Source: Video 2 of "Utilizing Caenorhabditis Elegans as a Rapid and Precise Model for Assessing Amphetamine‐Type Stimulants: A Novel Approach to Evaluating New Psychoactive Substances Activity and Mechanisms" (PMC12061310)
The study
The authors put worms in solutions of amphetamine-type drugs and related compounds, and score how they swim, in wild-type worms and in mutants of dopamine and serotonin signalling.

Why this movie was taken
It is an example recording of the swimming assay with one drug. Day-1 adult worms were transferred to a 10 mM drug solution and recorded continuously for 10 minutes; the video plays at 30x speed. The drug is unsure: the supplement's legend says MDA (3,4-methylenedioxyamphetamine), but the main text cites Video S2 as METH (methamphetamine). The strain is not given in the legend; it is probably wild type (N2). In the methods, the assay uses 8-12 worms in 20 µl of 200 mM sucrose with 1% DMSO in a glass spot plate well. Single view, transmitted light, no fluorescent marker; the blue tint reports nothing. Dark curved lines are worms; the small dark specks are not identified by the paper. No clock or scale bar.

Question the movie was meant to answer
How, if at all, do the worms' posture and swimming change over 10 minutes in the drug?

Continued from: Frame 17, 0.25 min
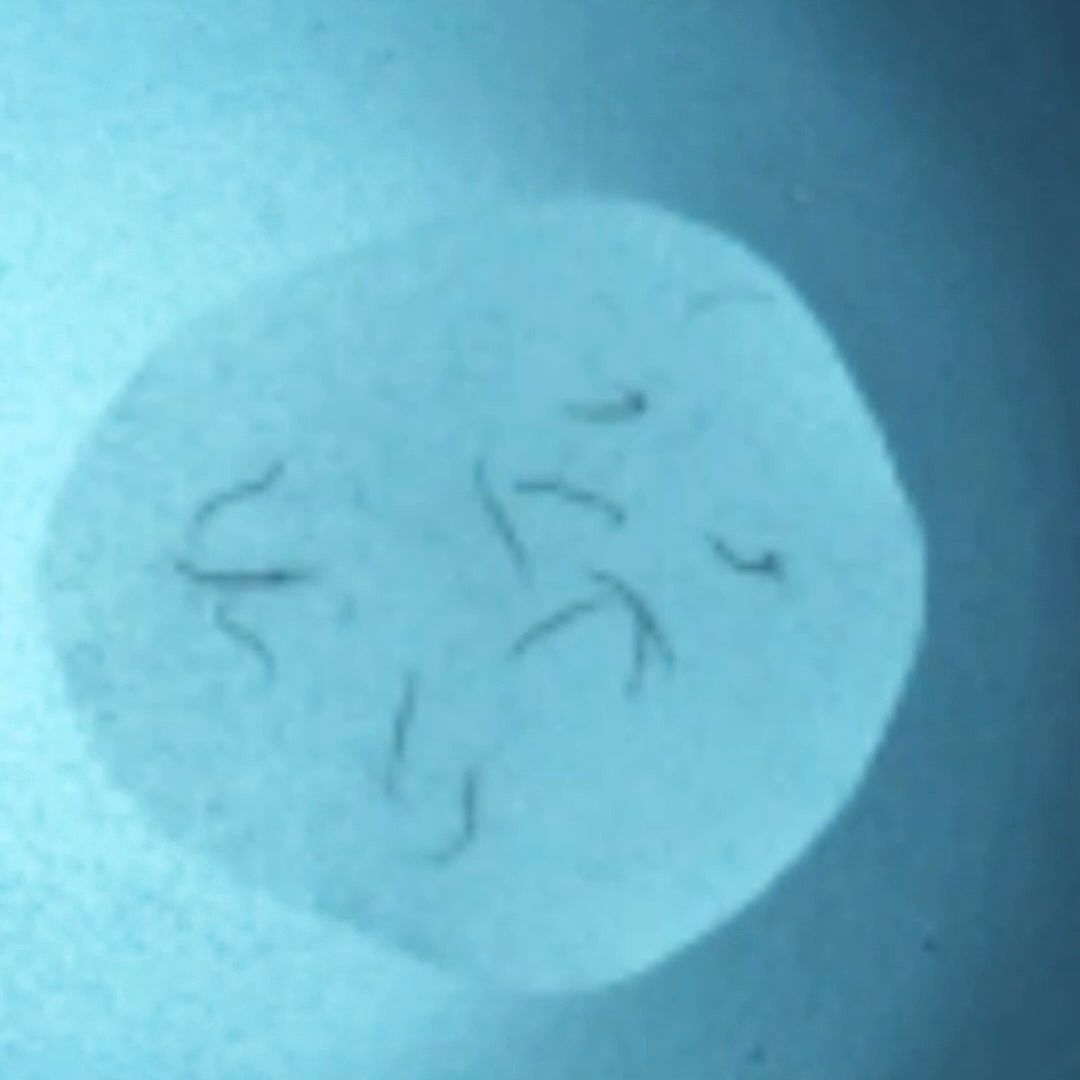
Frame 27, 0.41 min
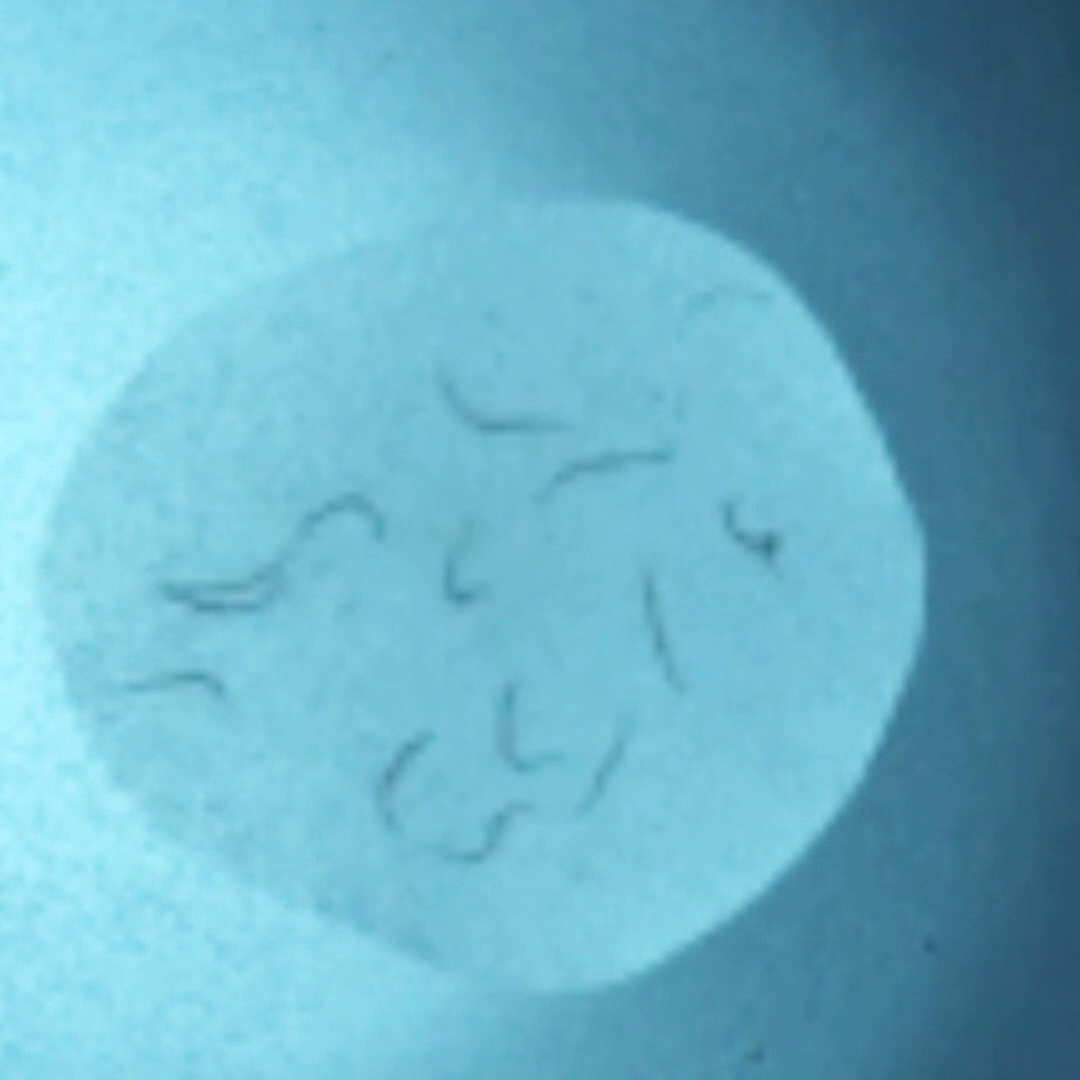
The worms' swimming circuit is working in nearly every animal, with no common drug posture after roughly 10-15 seconds in the solution. Over ten seconds, bodies pass through Cs, Ss, hooks and near-straight lines, so body-wall muscle on each side still contracts and relaxes. Most worms drift by about a body length or less, as expected from thrashing, which gives little thrust. Their beat rate cannot be read, so mild slowing remains possible.

The upper tight hook has opened, fitting a transient deep bend. The hook near the right edge instead stays in place with its dark end, only tilting and changing curvature slightly; that worm may be snagged on debris or holding a bend.

I would correct two readings: the forked body was two overlapping worms, now separate, and the thick line on the left now resolves into two lying side by side, perhaps held by contact. The count is therefore closer to thirteen.

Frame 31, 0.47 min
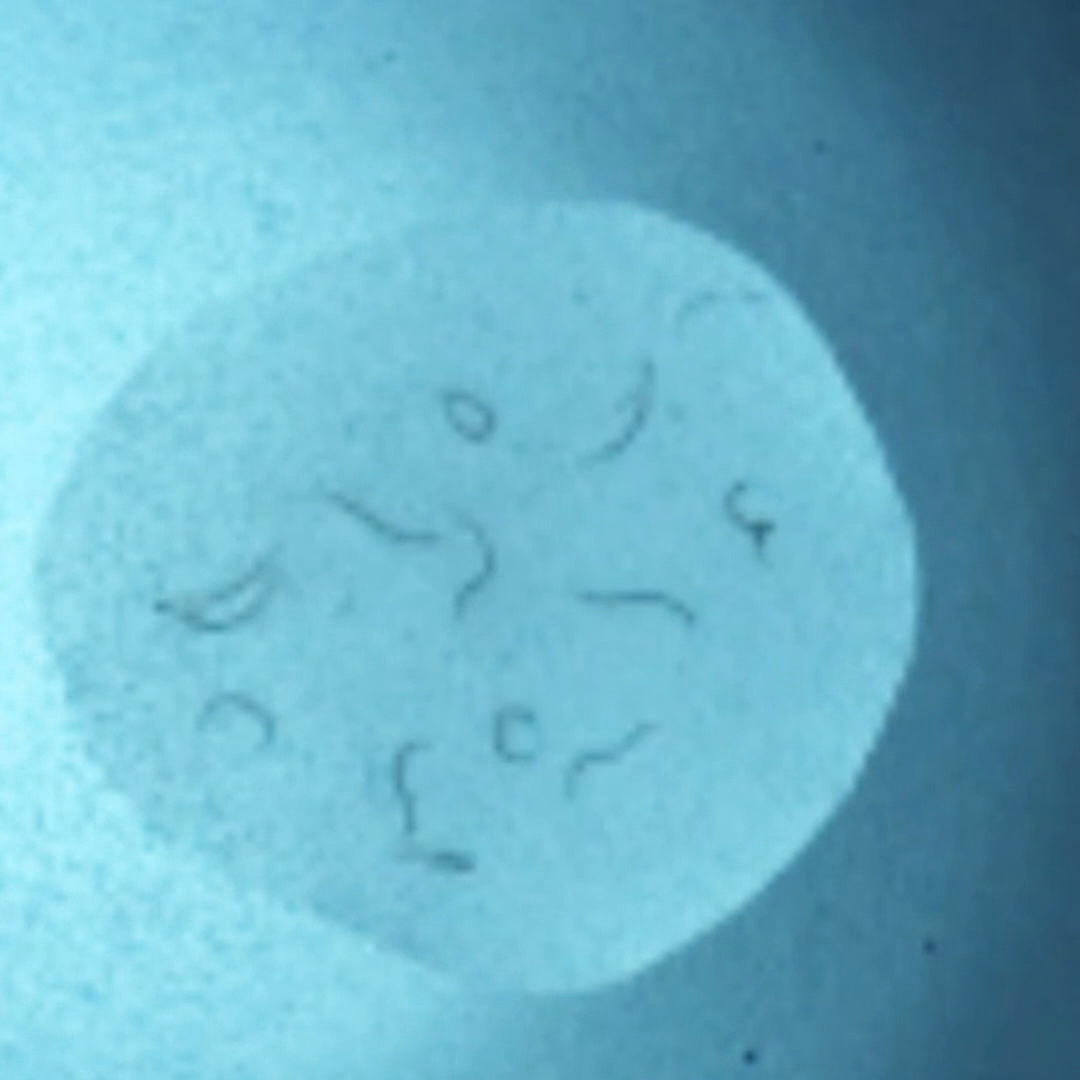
The worms are still bending actively about 17 seconds into exposure, but some now bend far deeper than a normal swimming C. In roughly four seconds, the uppermost worm has gone from an open L to a closed ring, and a worm in the lower centre has curled almost head to tail. A third near the bottom appears as a short, thick bar, probably a body folded back on itself. Such rings need strong contraction of the body-wall muscle along one side with the other side relaxed. The upper ring was closed at two moments about two seconds apart, so it may be held or re-formed; a turn, osmotic stress or early drug action could each explain it.

The paired worms on the left bow apart while still meeting at one end. The hooked worm near the right edge flexes while its dark end stays put, which favours snagging over paralysis.

No ring was visible when the worms were first free in the liquid, so this deep coiling developed within the first 20 seconds of exposure.

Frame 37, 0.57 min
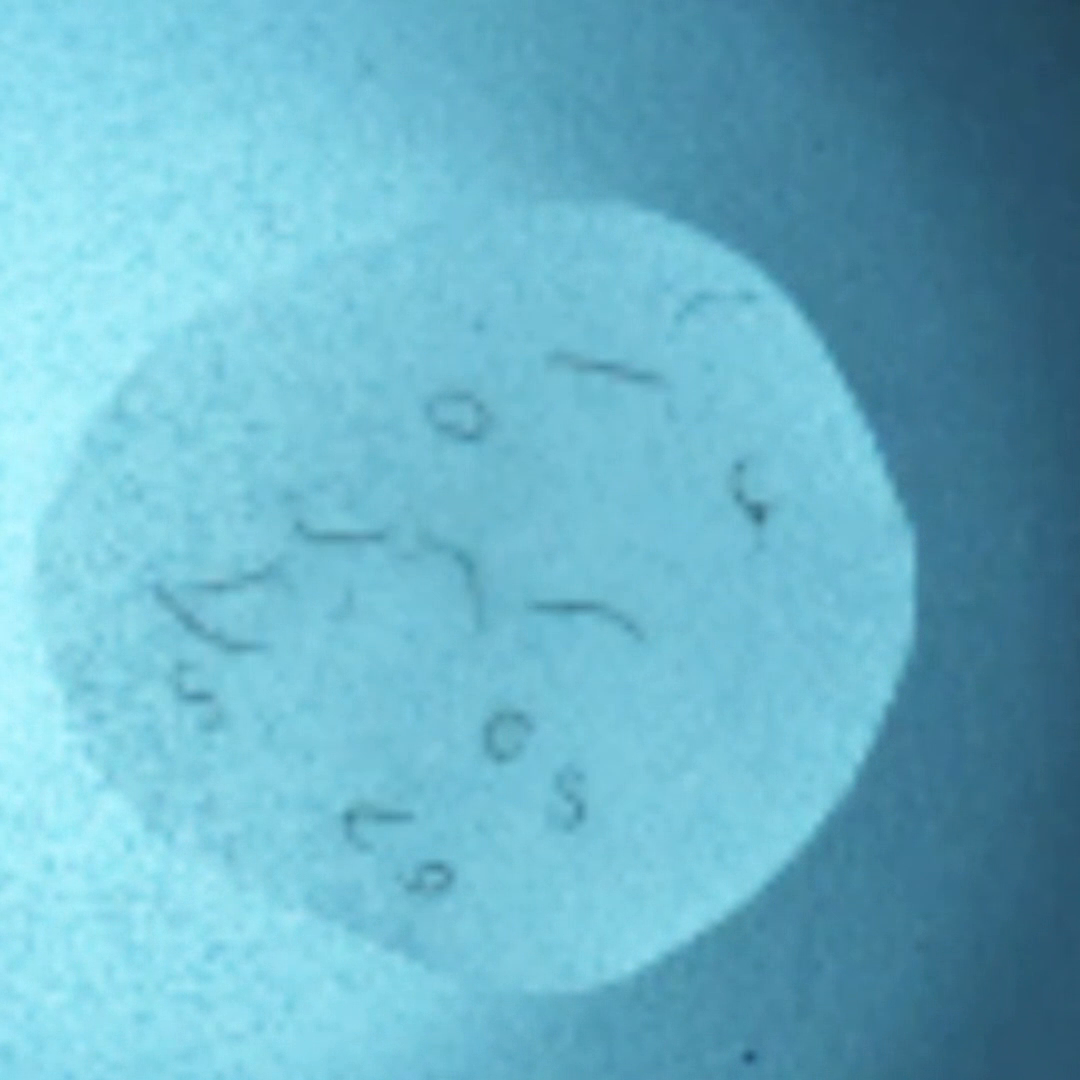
Coiling is becoming a sustained state in three of the worms, while most of the others keep swimming. The upper ring stays closed throughout these six seconds, changing only slightly in outline. The lower-centre worm closes fully and then loosens to a small gap, and the short bar near the bottom resolves into a loop with a free end, confirming a folded body. A swimming half-cycle normally lasts about a quarter of a second, so catching the rings repeatedly by chance is unlikely, though brief uncoiling between samples could be missed. Body-wall muscle on one side probably stays contracted because the motor circuit is slow to switch sides.

Their neighbours still reverse curvature, so the muscle is not generally paralysed. The central hooked worm changes less, and two small worms take compact S shapes, more crawl-like than swimming Cs. Dopamine promotes swim-to-crawl transitions in other work, but here drug, osmotic and handling effects cannot be separated without a control.

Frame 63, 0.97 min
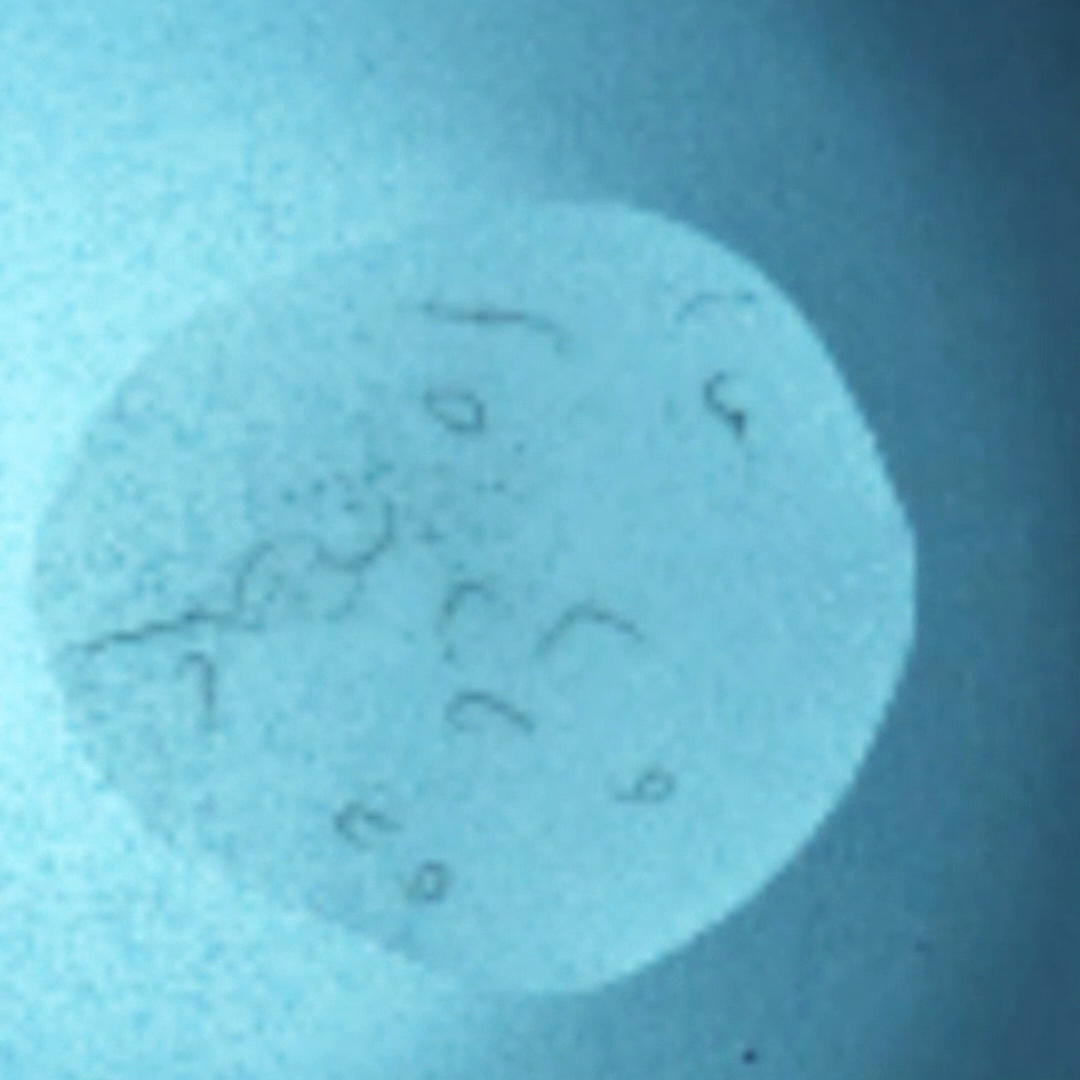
The worms' alternation between dorsal and ventral bending appears to be failing in several animals, which keep bending toward the same side without losing muscle tone. Over 24 seconds the upper ring never visibly opens, the bottom worm stays looped and its neighbour curls up. Two central worms keep arches facing the same way, changing only in depth; regular sampling could mimic this, but less plausibly in so many worms at once. Motor drive is probably biased to one side or slow to switch, from drug or osmotic stress.

Coiling is still reversible: the lower-centre worm opens, coils tightly for several seconds, then relaxes into an arc. The uppermost worm still changes curvature and travels about a body length.

The hooked worm near the right edge drifts steadily with its dark end, so it is not anchored as I suggested; attached debris is more likely.

Faint specks appear around a worm left of centre and darken bit by bit in place while body sharpness barely changes. An egg leaves the vulva at full size and should appear in one step, so particles growing or gathering in the liquid fit better than egg laying.

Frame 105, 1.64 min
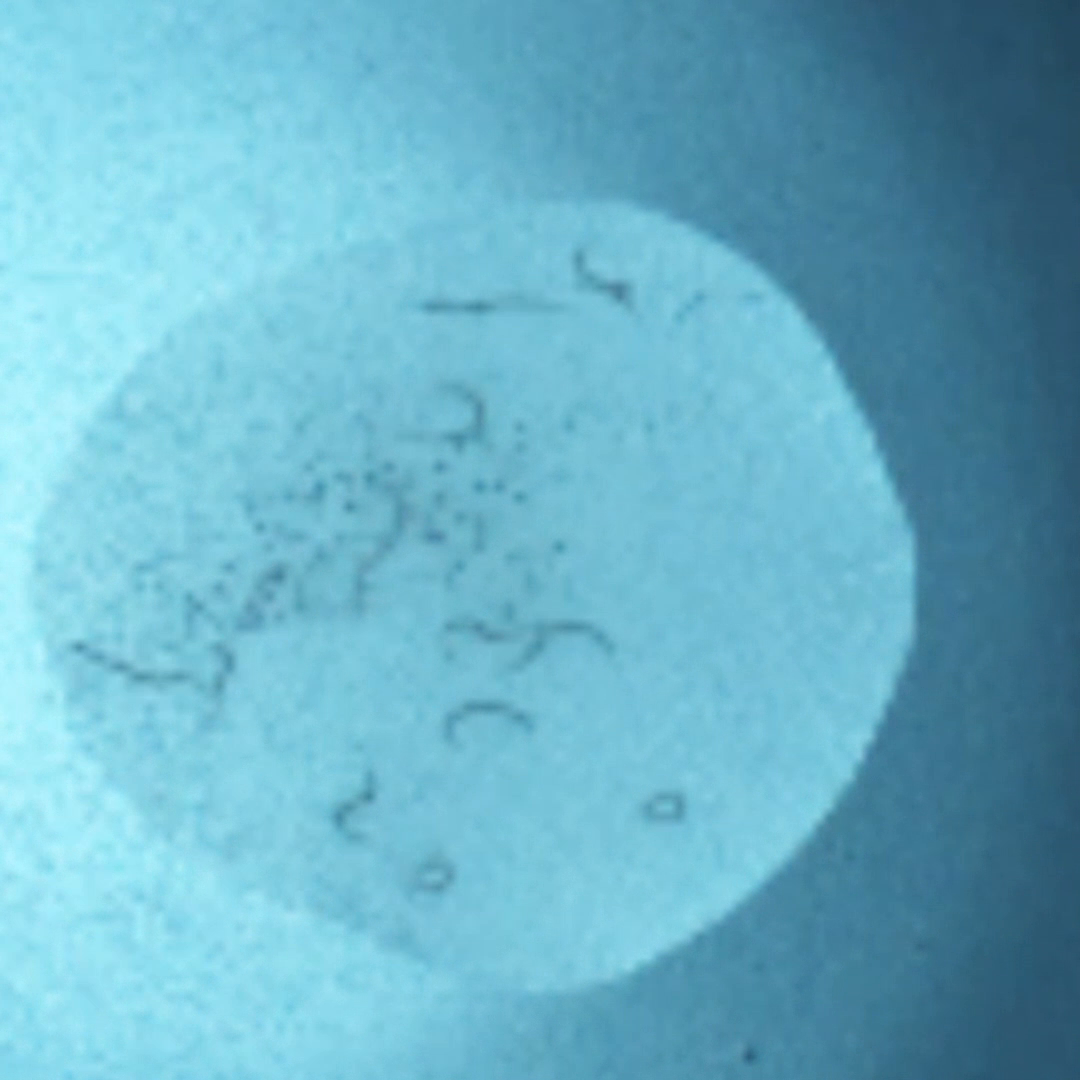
The worms' motor circuit still seems slow to switch bending sides, but the coils can unwind. Over 40 seconds the upper ring opens gradually into a C that still curves the same way. The contracted side has therefore partly relaxed without a visible opposite bend, consistent with sustained one-sided drive rather than rigid, irreversible contraction. The bottom worm stays looped, and the one near the lower right loosens and then closes again.

Muscle paralysis is still unlikely. The coil's lower-left neighbour unbends into a zigzag, the uppermost worm passes from an arc through a shallow S to nearly straight, and two central worms deepen, flatten and cross each other. The worm with the dark end moves more than a body length toward the rim, carrying it along. The lowest central arch never visibly reverses, only changes depth.

Many more specks stand out, several darkening where faint ones already lay. That favours settling or precipitating particles, or a focus change, over fresh egg laying; some could still be eggs.

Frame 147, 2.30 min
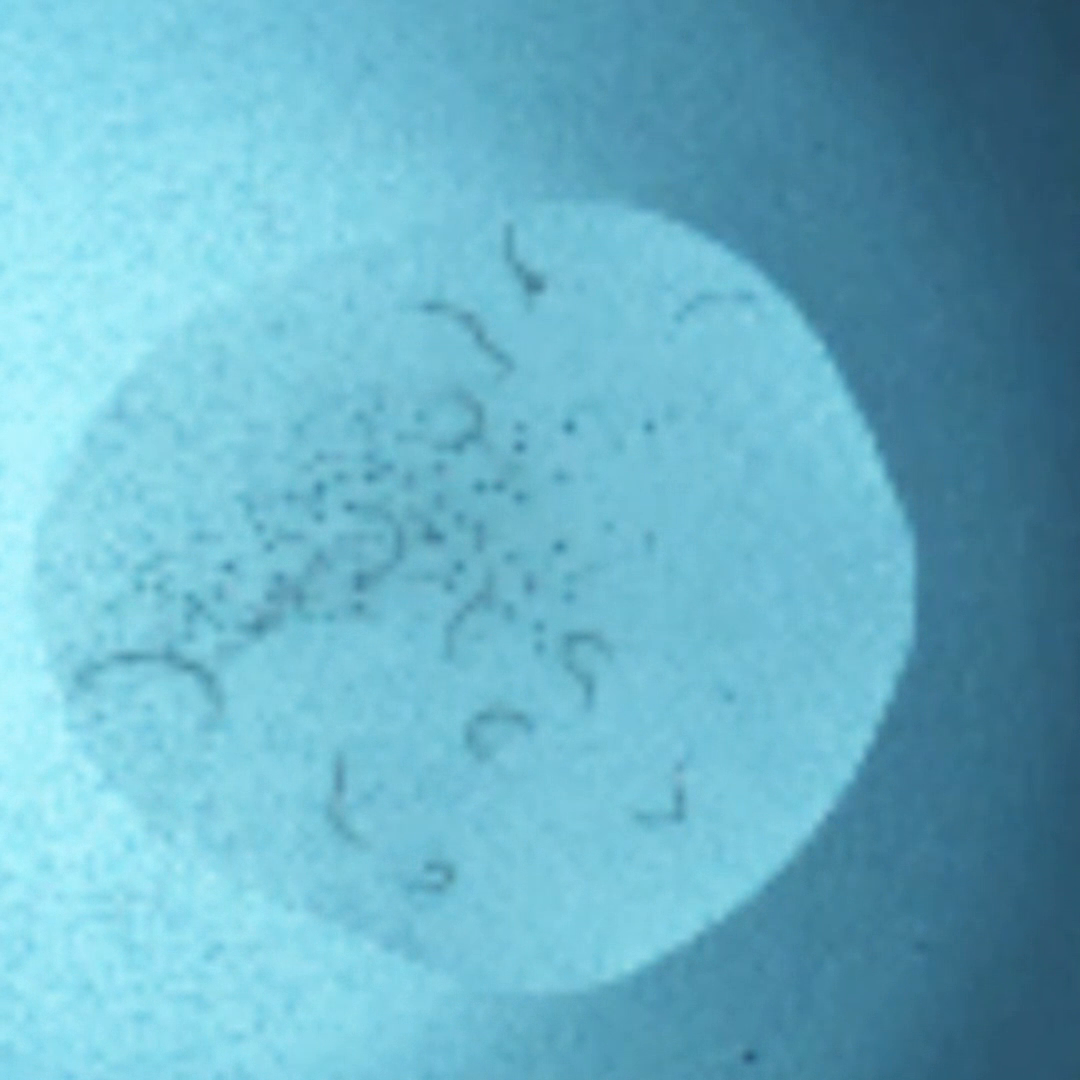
The worms still bend strongly but remain biased to one side, and the coils loosen without giving way to swimming. The bottom worm stays looped for most of these 40 seconds, then loosens into a hook. The lower-right worm closes, opens into a V, closes again and reopens to an angular bend. Its body-wall muscle therefore still contracts and relaxes, probably without full opposite bends, though sampling could miss them. The upper C barely changes, and the lowest central arch only deepens.

Other worms swim more freely. The uppermost alternates between straight and a shallow S, the two crossed worms separate, and the worm with the dark end crosses toward the left along the rim. This variation argues against uniform paralysis; drug, osmotic and handling effects remain inseparable.

The specks keep their places while worms move among them, and most go on darkening gradually. One darkens steadily about a body length from the nearest worm. Neither fits eggs, which would appear fully formed beside the animal that laid them; slowly growing particles, such as precipitate, are more likely.

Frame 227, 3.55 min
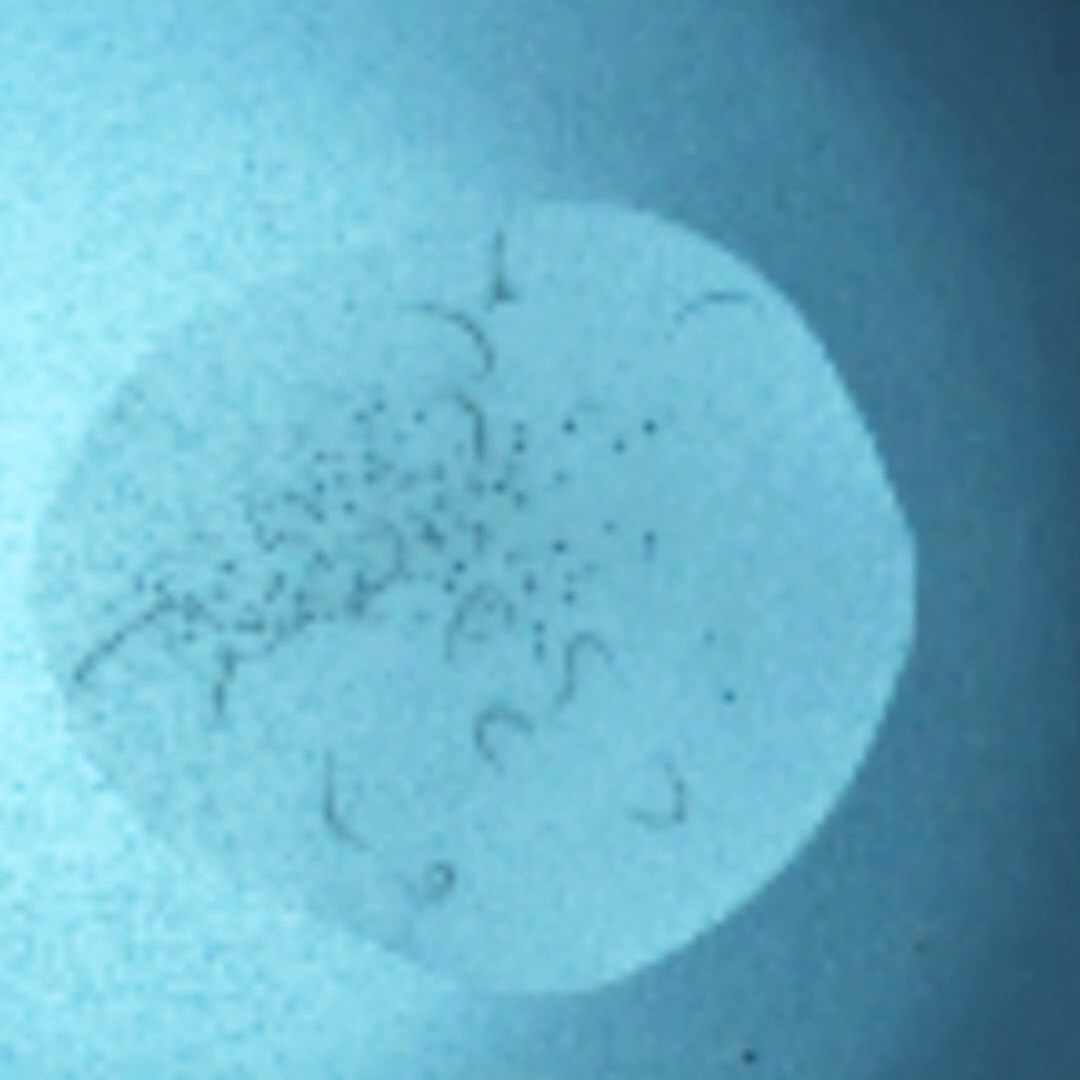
The worms now seem to bend slowly in place rather than swim. Over 75 seconds most stay within about a body length of where they were, whereas soon after transfer many drifted nearly that far in ten seconds. The L-shaped worm in the lower drop hardly changes, and the lowest central arch still faces the same way. Dopamine-linked slowing is possible, but osmotic stress or fatigue would look similar.

Their body-wall muscle is not paralysed. The upper C holds for about 55 seconds, then within a few seconds its lower limb opens through a shallow S and straightens, so weak opposite bending is still possible. The lower-right worm closes and reopens, while the central hook narrows to a loop and then becomes an S. The bottom worm shows that coils can return: it recoils from a hook into a ring before loosening slightly.

The long arch near the left rim was probably two worms end to end. It splits, and the outer one swings widely while its rim-side end stays put.

The specks finish darkening within the first minute or so of this interval and then level off, without moving. This slow approach to a plateau fits particles that have stopped growing better than bouts of egg laying.

